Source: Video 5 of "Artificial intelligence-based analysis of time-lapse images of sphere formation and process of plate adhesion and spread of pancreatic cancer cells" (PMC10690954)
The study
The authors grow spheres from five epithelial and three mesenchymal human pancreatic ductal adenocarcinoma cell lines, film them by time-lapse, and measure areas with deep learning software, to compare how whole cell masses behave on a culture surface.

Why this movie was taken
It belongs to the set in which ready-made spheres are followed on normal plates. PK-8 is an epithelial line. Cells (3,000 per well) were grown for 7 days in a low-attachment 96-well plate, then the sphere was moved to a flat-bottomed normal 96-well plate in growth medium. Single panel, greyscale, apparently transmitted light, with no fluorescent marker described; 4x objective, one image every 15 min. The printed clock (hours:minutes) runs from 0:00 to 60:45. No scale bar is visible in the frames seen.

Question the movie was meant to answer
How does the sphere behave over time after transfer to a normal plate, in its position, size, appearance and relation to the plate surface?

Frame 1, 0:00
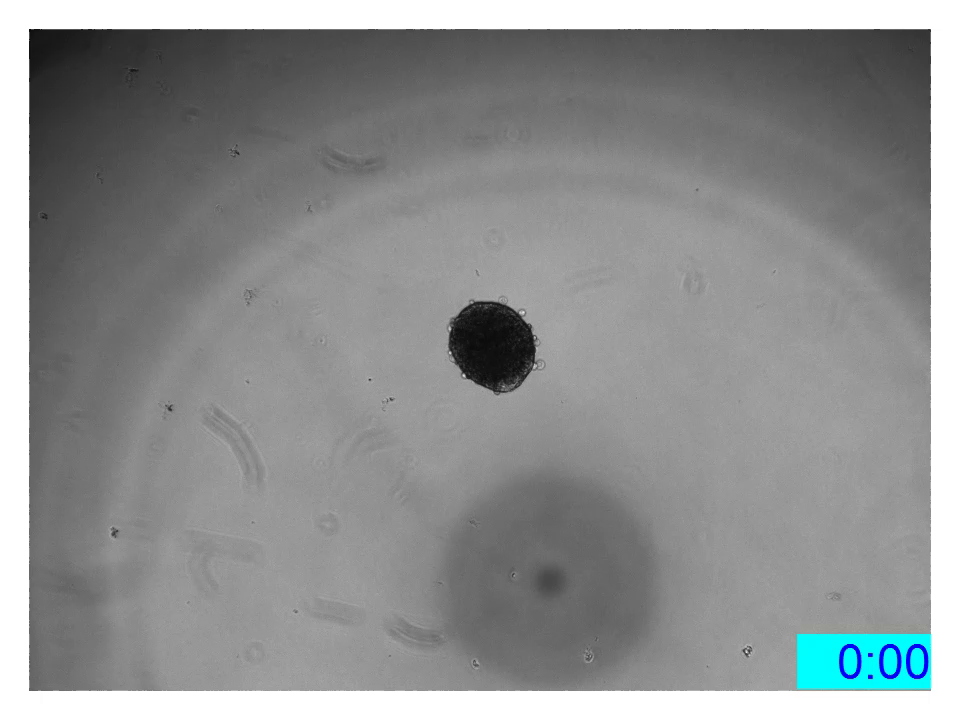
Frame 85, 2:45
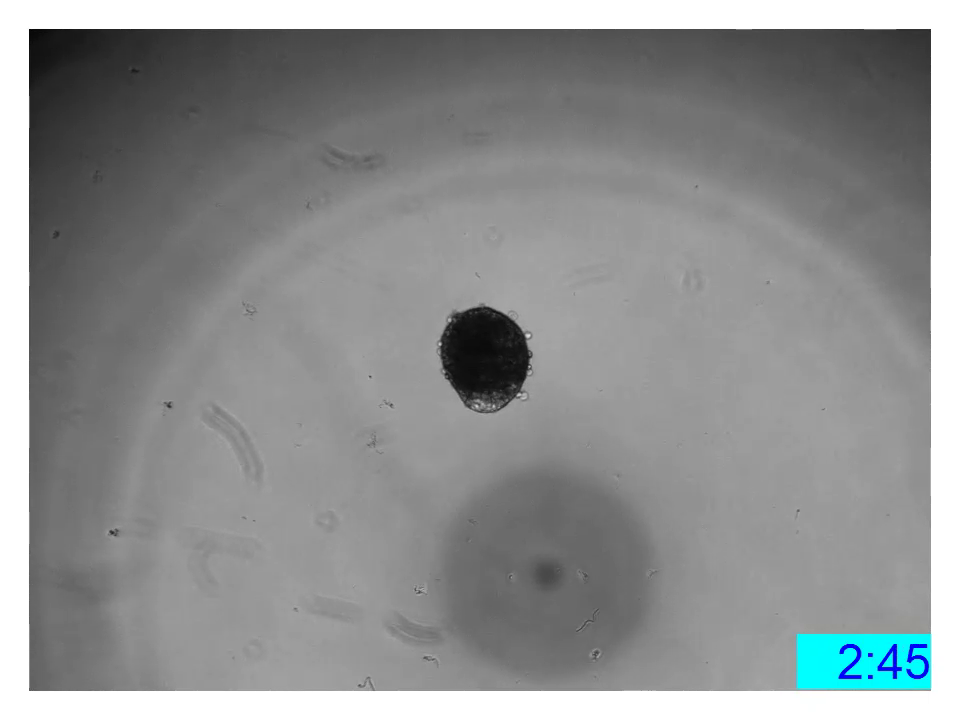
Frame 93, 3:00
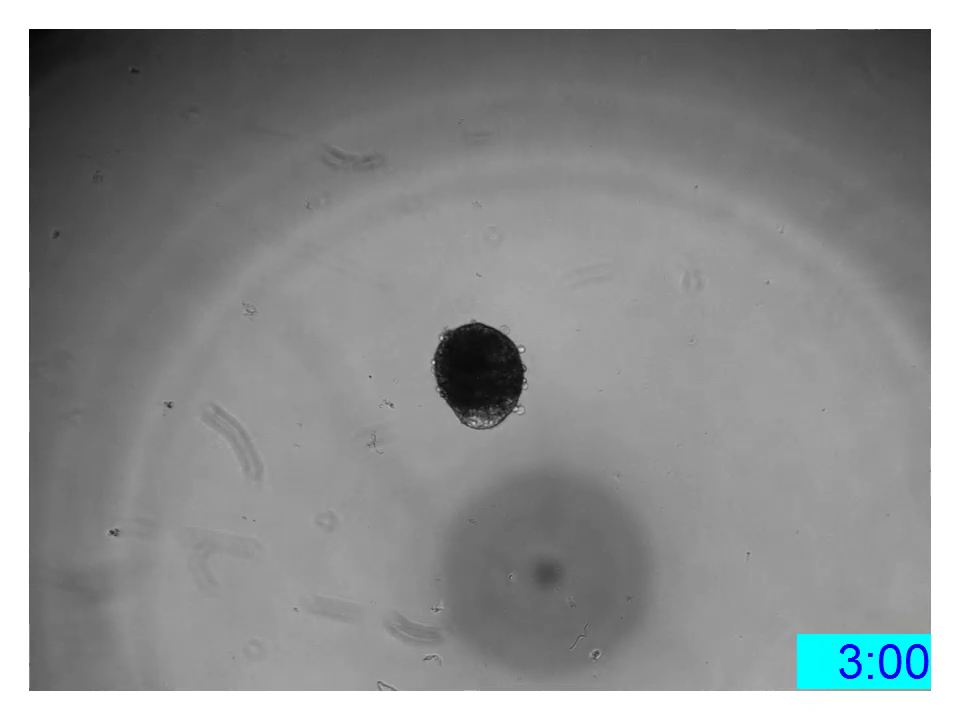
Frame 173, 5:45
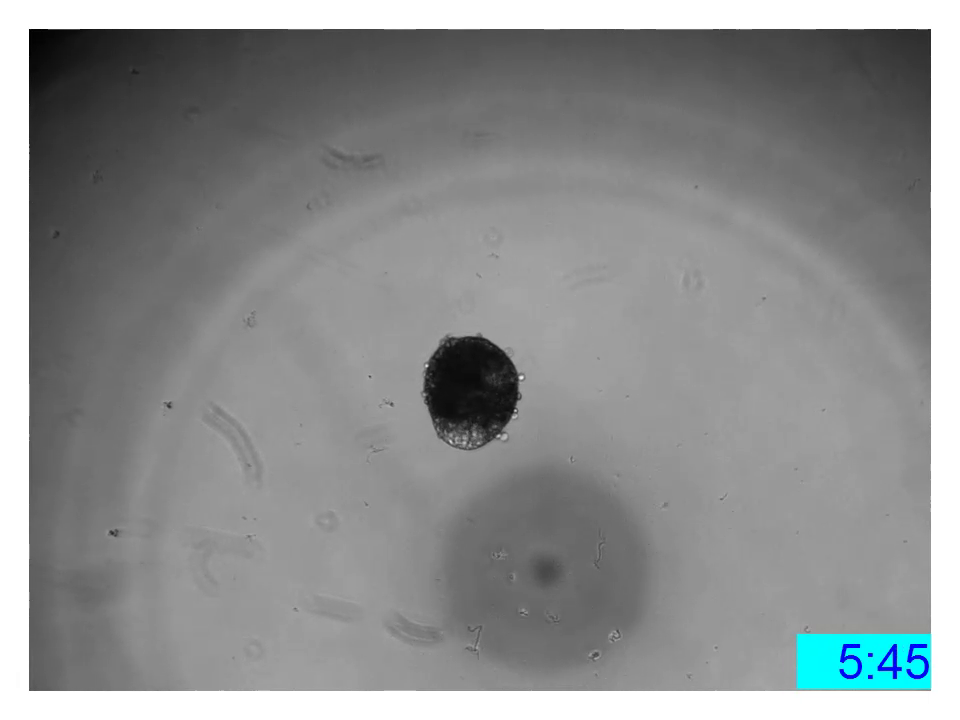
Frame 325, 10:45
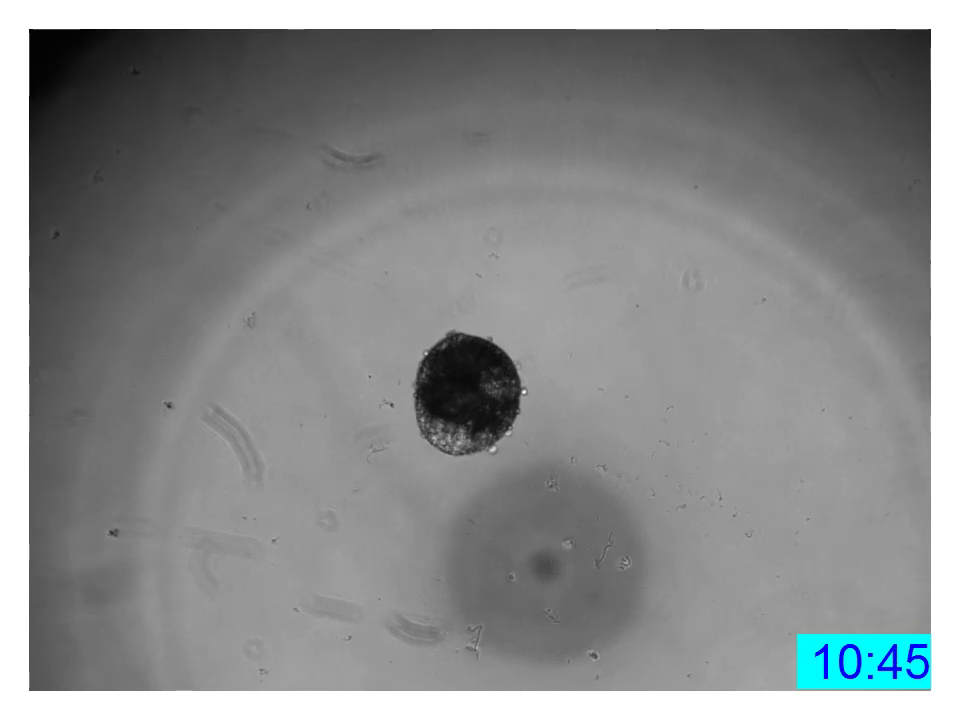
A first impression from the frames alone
The empty size hardly changes over 60 h, so area mainly reports fluid. Seen: the sphere returns to a similar dark, compact size after every collapse, close to its size at 0:00. Inference: there is little net gain of tissue, from low division, division balanced by death, or loss of cells. The starting sphere may have been nearly empty, perhaps vented during pipetting. Any growth curve from projected area in this set could then mistake fluid for growth. Height and residual fluid are unknown.

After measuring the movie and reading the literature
Sphere deflates to nearly its starting size
One ball of pancreatic cancer cells filmed for 60 hours swells up to two-fold in outline and, in its four large collapses, returns to within about 8% of its starting outline, so most of its changing size is probably cyst fluid, although tissue growth of up to roughly 40% cannot be ruled out.

The main test is missing: nobody counted cells, so low tissue growth is inferred from outline alone, in one sphere.

A PK-8 sphere moved to an ordinary plate does not attach. It swells as clear pockets appear inside, then abruptly shrinks and darkens, several times. Does its shrunken size stay constant, and does that mean the tissue hardly grows?

The shrunken size is nearly constant. The outline starts at 6143 px, peaks at 13,207, and after four of four large collapses reaches 6219, 6532, 5984 and 6645 px, within -3 to +8% of the start, with matching darkness. Two smaller dips stop well short, so not every drop empties the sphere. Volume, taken as a sphere, fell from 3.15 to 1.02 of its starting value in under 1.5 h. Cell number cannot do that and then reverse; fluid can. So area reports mostly fluid here.

The step to "little tissue gain" is weaker. A line through start and minima gives +10% volume in 60 h, 95% interval -19 to +39%; without the start the interval is too wide to use. A whole-mass doubling within 40 h is excluded if the collapsed shape is alike each time; a 30% gain is not. Height and leftover fluid are unseen, the last minimum is the largest, and small clumps appear at the surface at 35 and 60 h.

Outside evidence mostly fits slow growth. The same laboratory found low ATP in 3D for epithelial lines and Ki-67 only at the rim of PK-8 spheres. A PK-8 sphere 60 h into formation is about as large as this one at day 7, allowing for magnification; against this, it enlarged in its last day.

Emptying by pipetting is untested. The sphere starts as small and dark as when collapsed, but with one clear pocket present, and the paper's third sphere starts above its later minima.

The paper already reports repeated cyst rupture, cites this movie, and plots this sphere as trace No. 2 of Fig. 8A. Of its other two spheres, one repeats the pattern and one does so partly. It does not discuss the minima or growth. It uses area for adhesion, not growth, so the wider warning overreaches. Return to about the initial size after collapse is known from pancreas and cholangiocarcinoma organoids, with cell counts unrelated to the cycles.

Verdict: the observation is correct for the four large collapses; fluid dominance is well supported in this sphere; low net growth is likely but loosely bounded; its cause is untested. It is a measurement caution within a known phenomenon. The decisive test is cell counts or DNA content, with 3D volume, at successive minima.

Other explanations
1. Hidden growth: tissue grows 10-40% but is masked by compaction, flattening or variable residual fluid. For: the confidence interval permits it, the last minimum is the largest, height is unseen, the formation sphere enlarged. Against: the minimum at 42 h is the smallest. A whole-mass doubling time of 40 h or less would give an area ratio of at least 2.0 at 60.3 h against 1.08 observed, if the collapsed shape is alike each time. About 25%.
2. Tissue loss masking division: clumps are seen at 35 and 60 h, but small. A partial contributor, about 30%.
3. Active contraction, or a minimum set by wall elasticity rather than tissue volume: would also give a reproducible minimum. Not separable here; about 15% as the main cause.
4. Focus, drift or threshold artefact: three thresholds and outlines agree and neighbouring debris does not change with the collapses. Under 2%.
5. Sphere vented by pipetting before 0:00: frame 1 is as dark and small as the collapsed states, which fits, but a lucent pocket is already present and no pre-transfer frame exists. Trace No. 3 starts above its later minima, so it is not general. About 35% for this sphere, untested.

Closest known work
Nearest: PMC7903752 (opened): pancreas and cholangiocarcinoma organoids inflate and suddenly collapse to about their initial size before expanding again; cell counts showed no correlation with these oscillations, and minimal and maximal areas were quantified. Same: sawtooth, return to initial size, size distinct from cell number. Differs: organoids with a single-layered wall, whose cell number rises. Left as new: only the measured near-constancy of four minima in one matrix-free PK-8 cancer sphere.
PMC7990961 (opened): same laboratory; low ATP in 3D for epithelial lines and peripheral Ki-67 in PK-8 spheres. Same line and sphere culture; no collapsed-size measure in the passages read.
PMC11269295 (opened): lumens in pancreatic cancer organoids; no matching collapse cycles in the passages read.
Not opened, abstracts only: PMC8664257 (Hydra spheroids, inflation-deflation cycles); PMC10937908 (organoid size as a fluid secretion readout); PMC12807866 (lumen pressure against proliferation in pancreatic organoids).

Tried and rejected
Integrated optical density as a tissue measure: it rises and falls with area (about 4,650-7,660) because the core is saturated dark, so it cannot report mass. First formation-movie segmentation returned no output; repeated on sampled frames. Focus or threshold artefact: rejected, except that the 0.8 threshold jumps falsely at about frames 1750-1790 and the 0.6 threshold is noisy before about frame 600. The claim that area curves in this whole set confuse fluid with growth: not supported; Movies 6-8 show attachment and outgrowth, with no sawtooth in the sampled frames, viewed by eye, not measured. Treating every dip as an emptying: rejected, 2 of 6 are partial.

